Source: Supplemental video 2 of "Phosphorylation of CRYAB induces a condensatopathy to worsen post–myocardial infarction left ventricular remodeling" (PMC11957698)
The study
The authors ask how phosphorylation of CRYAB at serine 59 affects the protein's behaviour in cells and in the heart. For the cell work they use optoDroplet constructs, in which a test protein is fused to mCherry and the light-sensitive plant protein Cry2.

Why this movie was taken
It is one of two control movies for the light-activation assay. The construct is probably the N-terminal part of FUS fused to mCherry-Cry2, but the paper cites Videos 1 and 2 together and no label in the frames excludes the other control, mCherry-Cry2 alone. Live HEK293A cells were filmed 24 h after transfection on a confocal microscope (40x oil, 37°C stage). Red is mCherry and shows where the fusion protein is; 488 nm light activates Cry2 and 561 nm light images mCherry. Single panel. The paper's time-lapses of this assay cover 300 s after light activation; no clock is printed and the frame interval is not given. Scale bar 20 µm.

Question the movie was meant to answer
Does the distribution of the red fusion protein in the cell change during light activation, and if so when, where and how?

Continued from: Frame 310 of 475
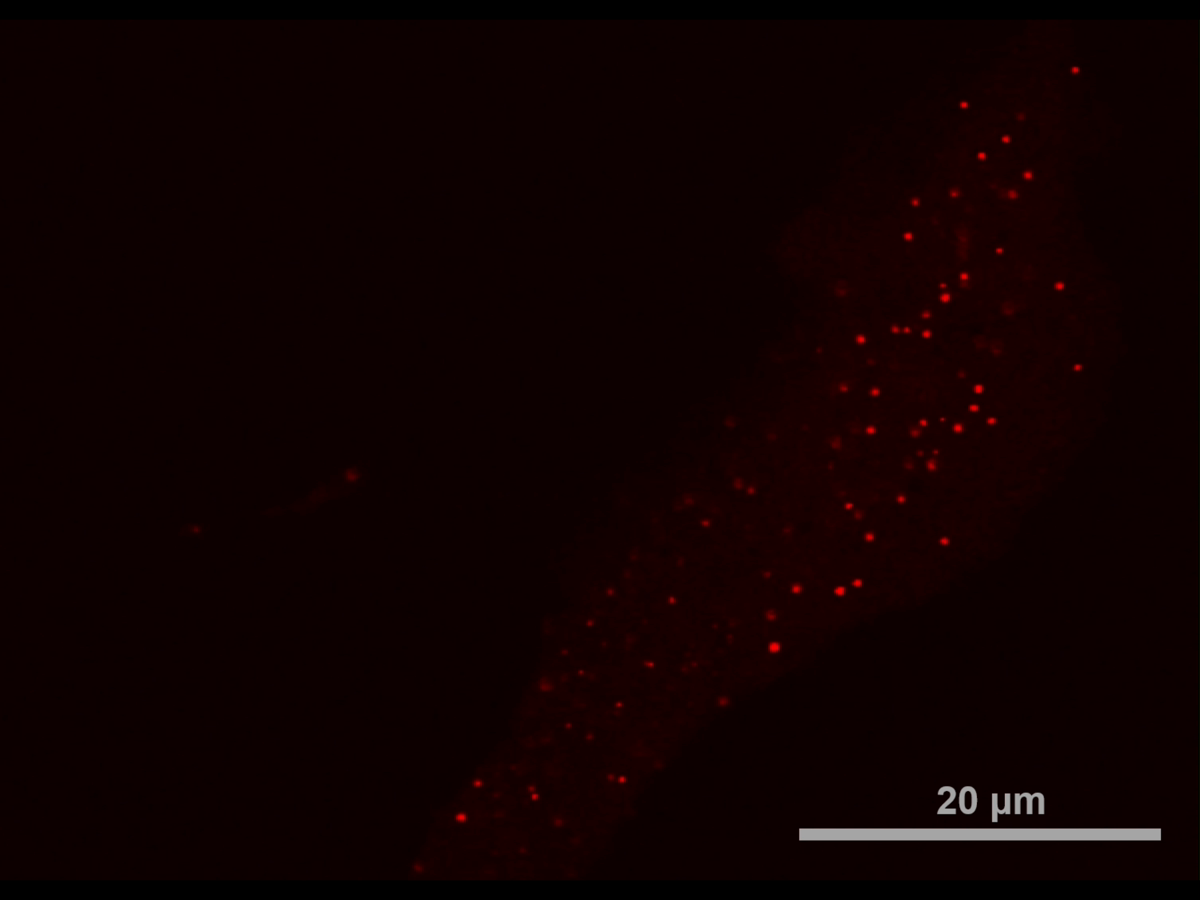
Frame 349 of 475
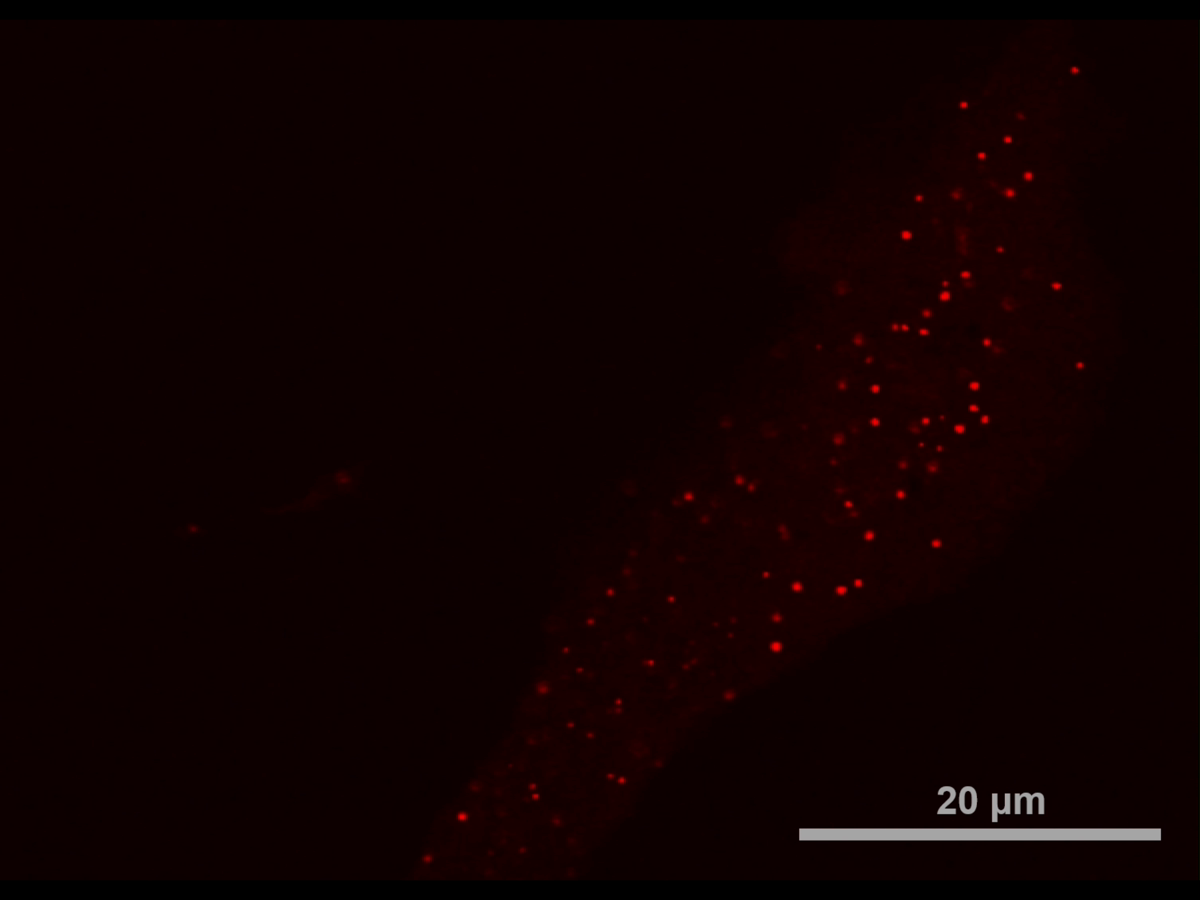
The fusion protein holds its clustered state and still adds to it slightly: over what would be about 25 s, nearly all bright puncta persist, the summed cluster signal rises by up to a tenth and a few more dim spots become distinct, while the dispersed haze barely changes. Assembly therefore probably still outpaces loss a little, although a small shift of focus could add to the gain. In other work, activated Cry2 takes minutes to relax in the dark, so this persistence does not show whether blue light is still being delivered.

Individual clusters still change. One on the far side of the broad middle sharpens mainly around frame 343, while another across the cell fades from about then. A third brightens by frame 336 and dims again, which favours movement through the optical section over assembly and dissolution. The one-way changes could be either.

A few puncta shift about 0.5 µm in different directions, so local cytoplasmic motion is likelier than whole-cell flow. The joined spot stays single, its neighbour about 1 µm away and the 0.6 µm pair stay apart, and no new fusion is evident. Coalescence remains at most a minor route of growth.

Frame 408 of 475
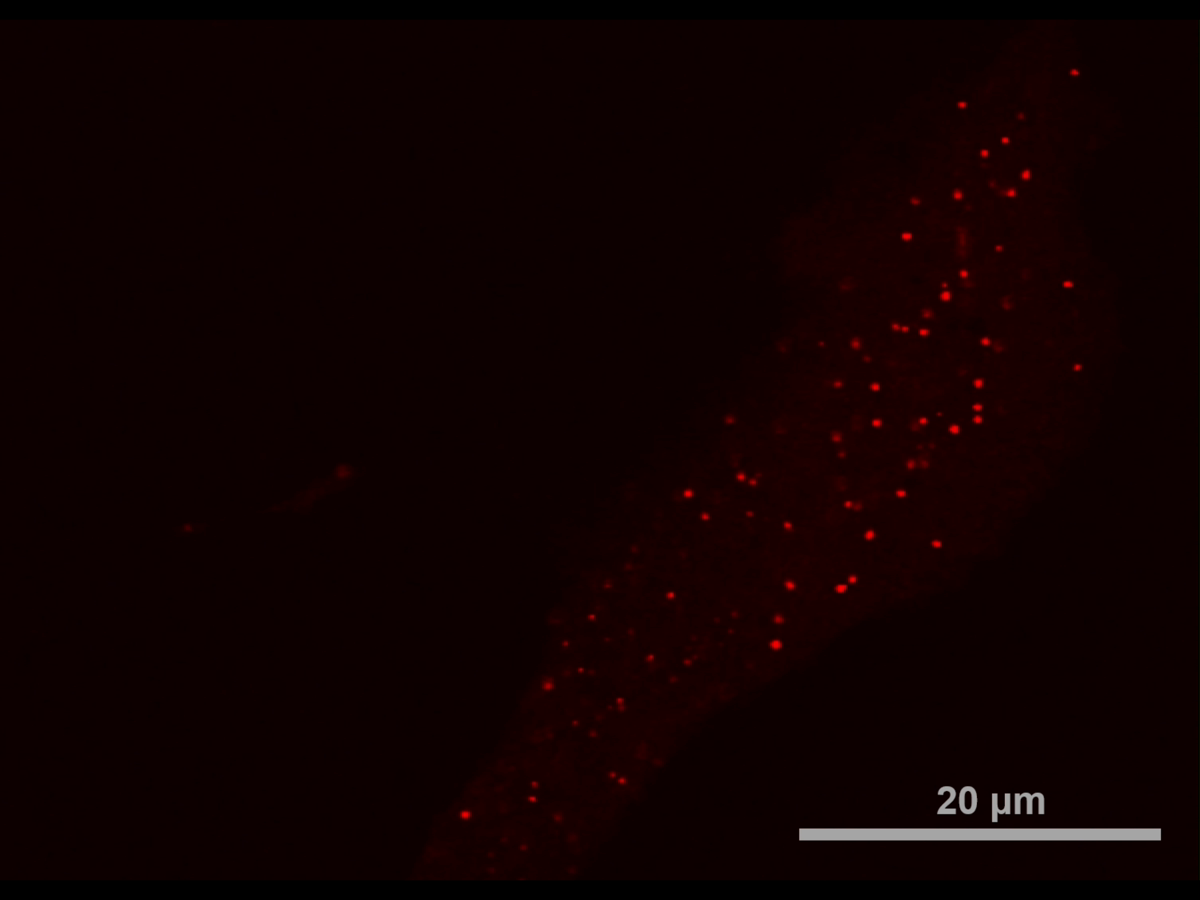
The fusion protein stays in its clustered state, and the clusters show no clear coarsening over what would be about 37 s. Most bright puncta and the haze persist. A dim punctum also survives beside a brighter one in the upper half, so there is no obvious sign of large clusters drawing protein from small ones. Exchange may be slow or nearly balanced.

The best test of contact is on the far side of the broad middle: two bright puncta move from about 0.9 to 0.6 µm apart by frame 359, then remain resolved for roughly 30 s, shifting alignment without merging. Crowding, tethers, a gap in depth or stiff surfaces could each keep them apart, so this does not prove solidity.

Two blurred spots in the middle sharpen, mainly from about frames 379–388, while others fade lower down, including one at the lower edge. Focal drift fits this mix, though local growth and loss remain possible. One punctum near the far edge drifts about 0.7 µm outward, again local motion.

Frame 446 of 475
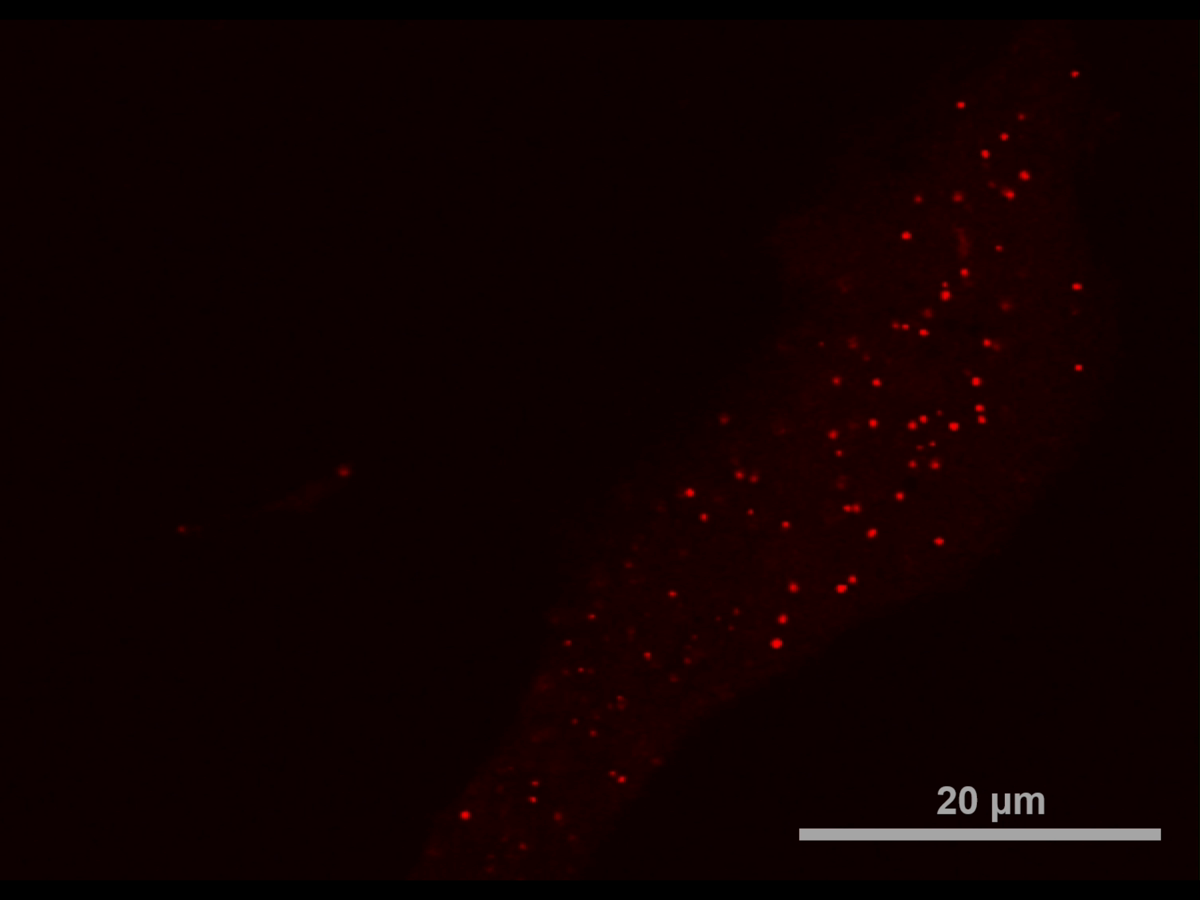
The fusion protein remains condensed, with no clear net gain or loss of clusters over what would be about 24 s: most bright puncta persist and a weak dispersed pool remains between them.

The lower-edge punctum that faded earlier brightens, dims and brightens again. This favours movement through the optical section over its dissolution and reassembly. In the broad middle, one blurred spot sharpens late beside a brighter neighbour, while two others become distinct as their separation grows from about 0.6 to 1.2 µm. Closeness therefore does not commit clusters to fuse. A punctum on the opposite edge of the lower half fades steadily from about frame 427; focal drift or true loss could explain it.

The 0.6 µm pair on the far side remains resolved, as do the joined spot and its neighbour about 0.9 µm away. The far-edge punctum drifts another 0.5 µm outward, consistent with local cytoplasmic motion. Without further coalescence, cluster liquidity remains unproven.

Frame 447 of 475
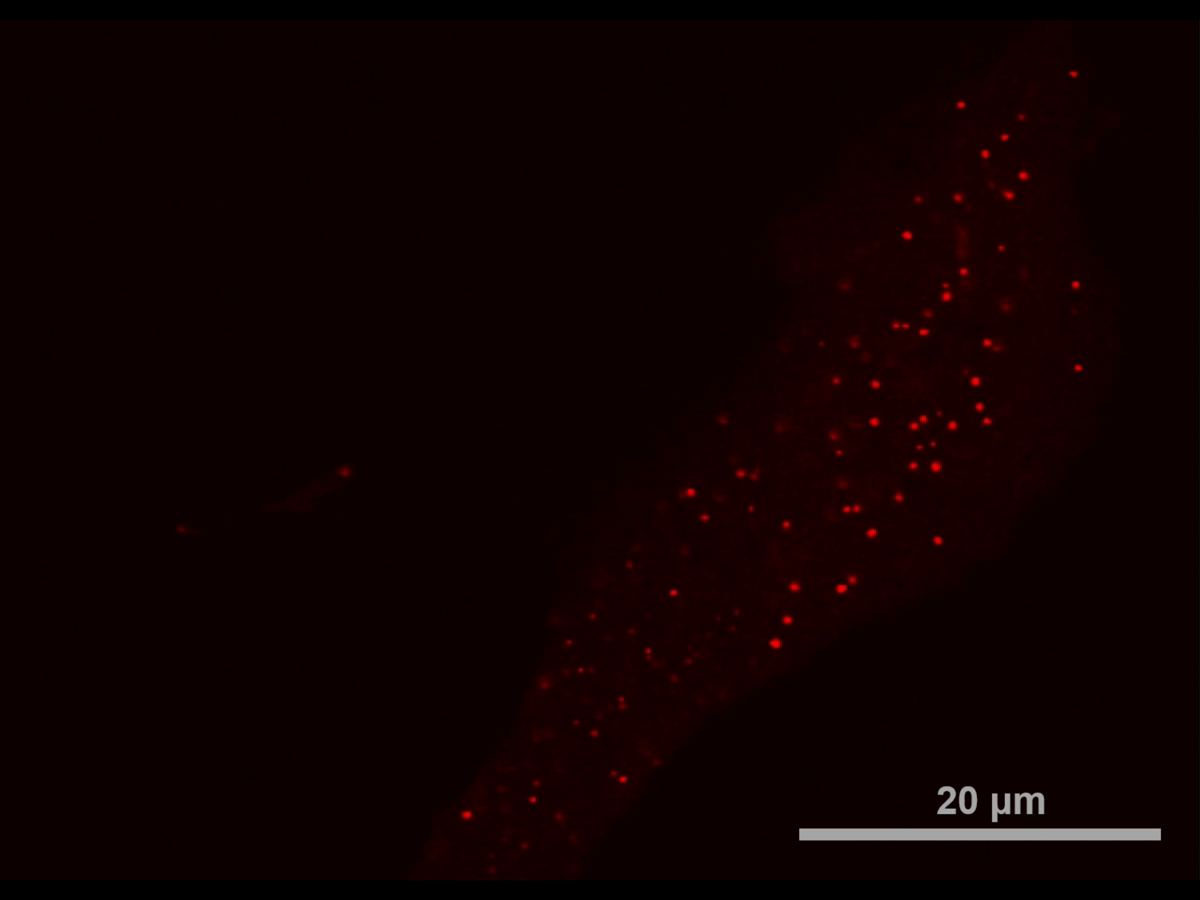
The fusion protein remains condensed, with no resolvable assembly, dissolution or fusion: essentially every bright punctum and the haze carry over. Although this is a single video frame, the picture in this movie is renewed only about every six or seven frames and frame 447 is a renewal, so the step probably spans about 4 s if the movie lasts 300 s. Over that time it mainly shows how clusters jiggle, since growth and loss took many seconds earlier: the typical punctum moves only about 0.06 µm, and nine in ten move less than about 0.2 µm.

The close pair on the far side of the broad middle widens from about 0.7 to 0.9 µm, mostly because one member shifts. A punctum near the lower edge also moves about 0.3 µm. These independent steps fit confined thermal motion or local cytoplasmic jostling, and argue against rigid attachment within the pair, although one step this small cannot show lasting separation. One punctum in the broad middle looks brighter, and the one that had been fading on the opposite edge of the lower half recovers, which favours focal movement over true loss there; slow protein exchange could contribute to the rest.

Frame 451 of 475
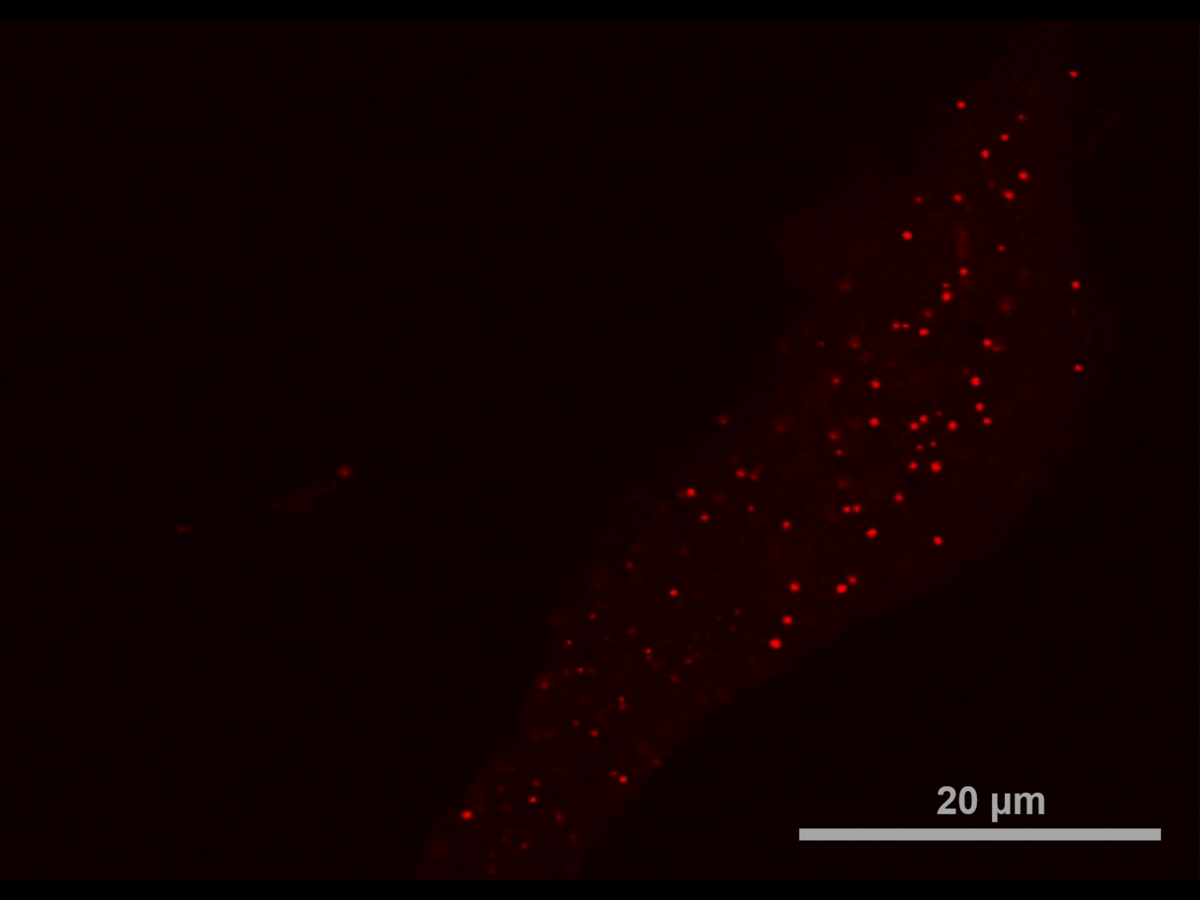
The fusion protein stays condensed, with no visible change in cluster number, position or brightness. Every punctum holds its place through all five frames, including the close pair on the far side of the broad middle, which stays about 0.9 µm apart, and the spot near the lower edge that had just shifted. The faint haze between puncta is also unchanged.

Such complete stillness, with not even the small jiggle expected of sub-micrometre clusters in living cytoplasm, right after a step in which several puncta moved, shows that one acquired image is being repeated over several video frames. The interval therefore says nothing about how stable or tethered the clusters are.

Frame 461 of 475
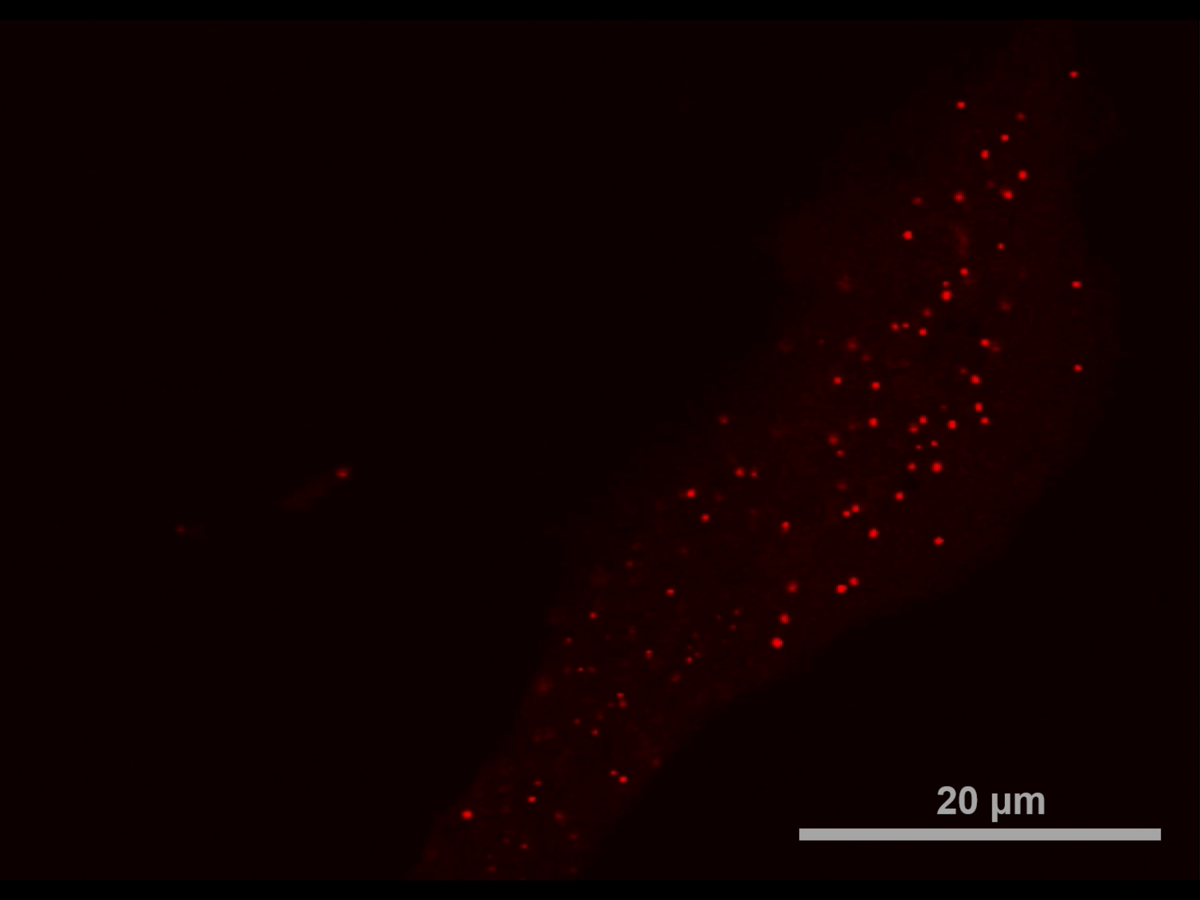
The fusion protein remains condensed, with no net assembly, dissolution or clear fusion. Clusters hold still until a small step at frame 454, then again until another by frame 461. With the step at 447, this supports my reading that each acquired image is repeated, for about seven video frames, or roughly 4.4 s if the movie spans 300 s. Faster cluster motion is therefore unseen.

Across these two steps most puncta move about 0.1 µm or less, a small displacement for free sub-micrometre particles over seconds, so crowding or tethering probably still confines them. A pair about 0.6 µm apart in the broad middle tilts without merging, and the far-side pair narrows to about 0.7 µm and widens again to about 0.8 µm, so neighbours can shift relative to each other without coalescing.

One punctum in the broad middle blurs at frame 454 and partly recovers by 461, which favours focal movement over dissolution. Nearby, one spot sharpens while another toward the lower edge softens, consistent with the same mixed motion in depth, though protein exchange could contribute.

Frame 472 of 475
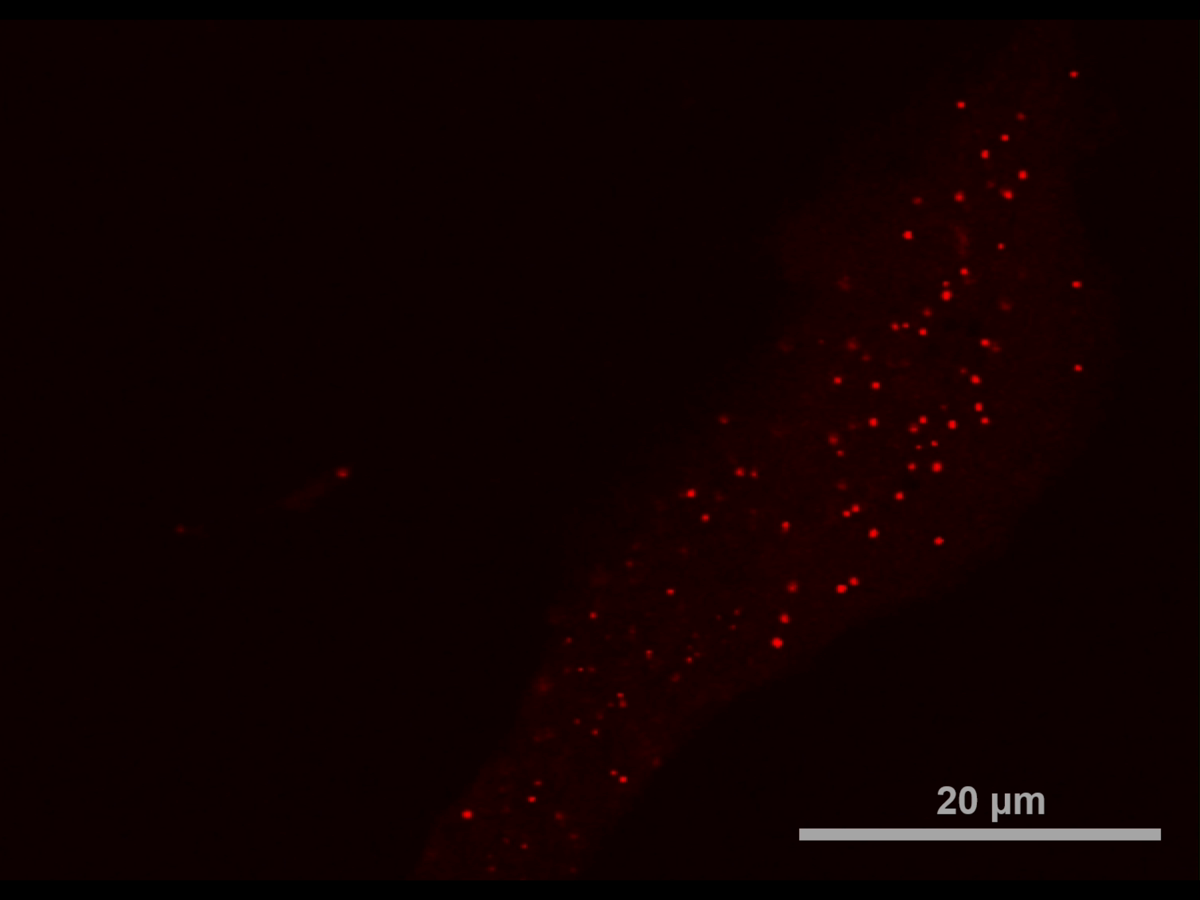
The fusion protein remains condensed, and nothing resolvable changes: every punctum, including the close pairs, keeps its position and brightness through frame 472. The step expected near frame 468 if each image lasts about seven video frames does not come. Rather than newly arrested clusters, this is probably the last acquired image being held, so the interval says nothing about cluster stability or mobility.

This last state answers the movie's question. An initially dispersed protein became, after a lag, about a hundred small clusters throughout the cell while part of it stayed dispersed. The clusters grew mainly in place, fast at first and then ever more slowly, probably by capturing diffusing protein, with only one likely merger. That fits light-driven Cry2 oligomerisation crossing an assembly threshold. The companion control movie stays diffuse throughout, as mCherry-Cry2 alone should, so this is very probably the FUS construct, although neither movie is labelled. Liquidity, reversibility, and nuclear versus cytoplasmic location remain untested here; recovery after bleaching, a dark period and a nuclear marker would address them.

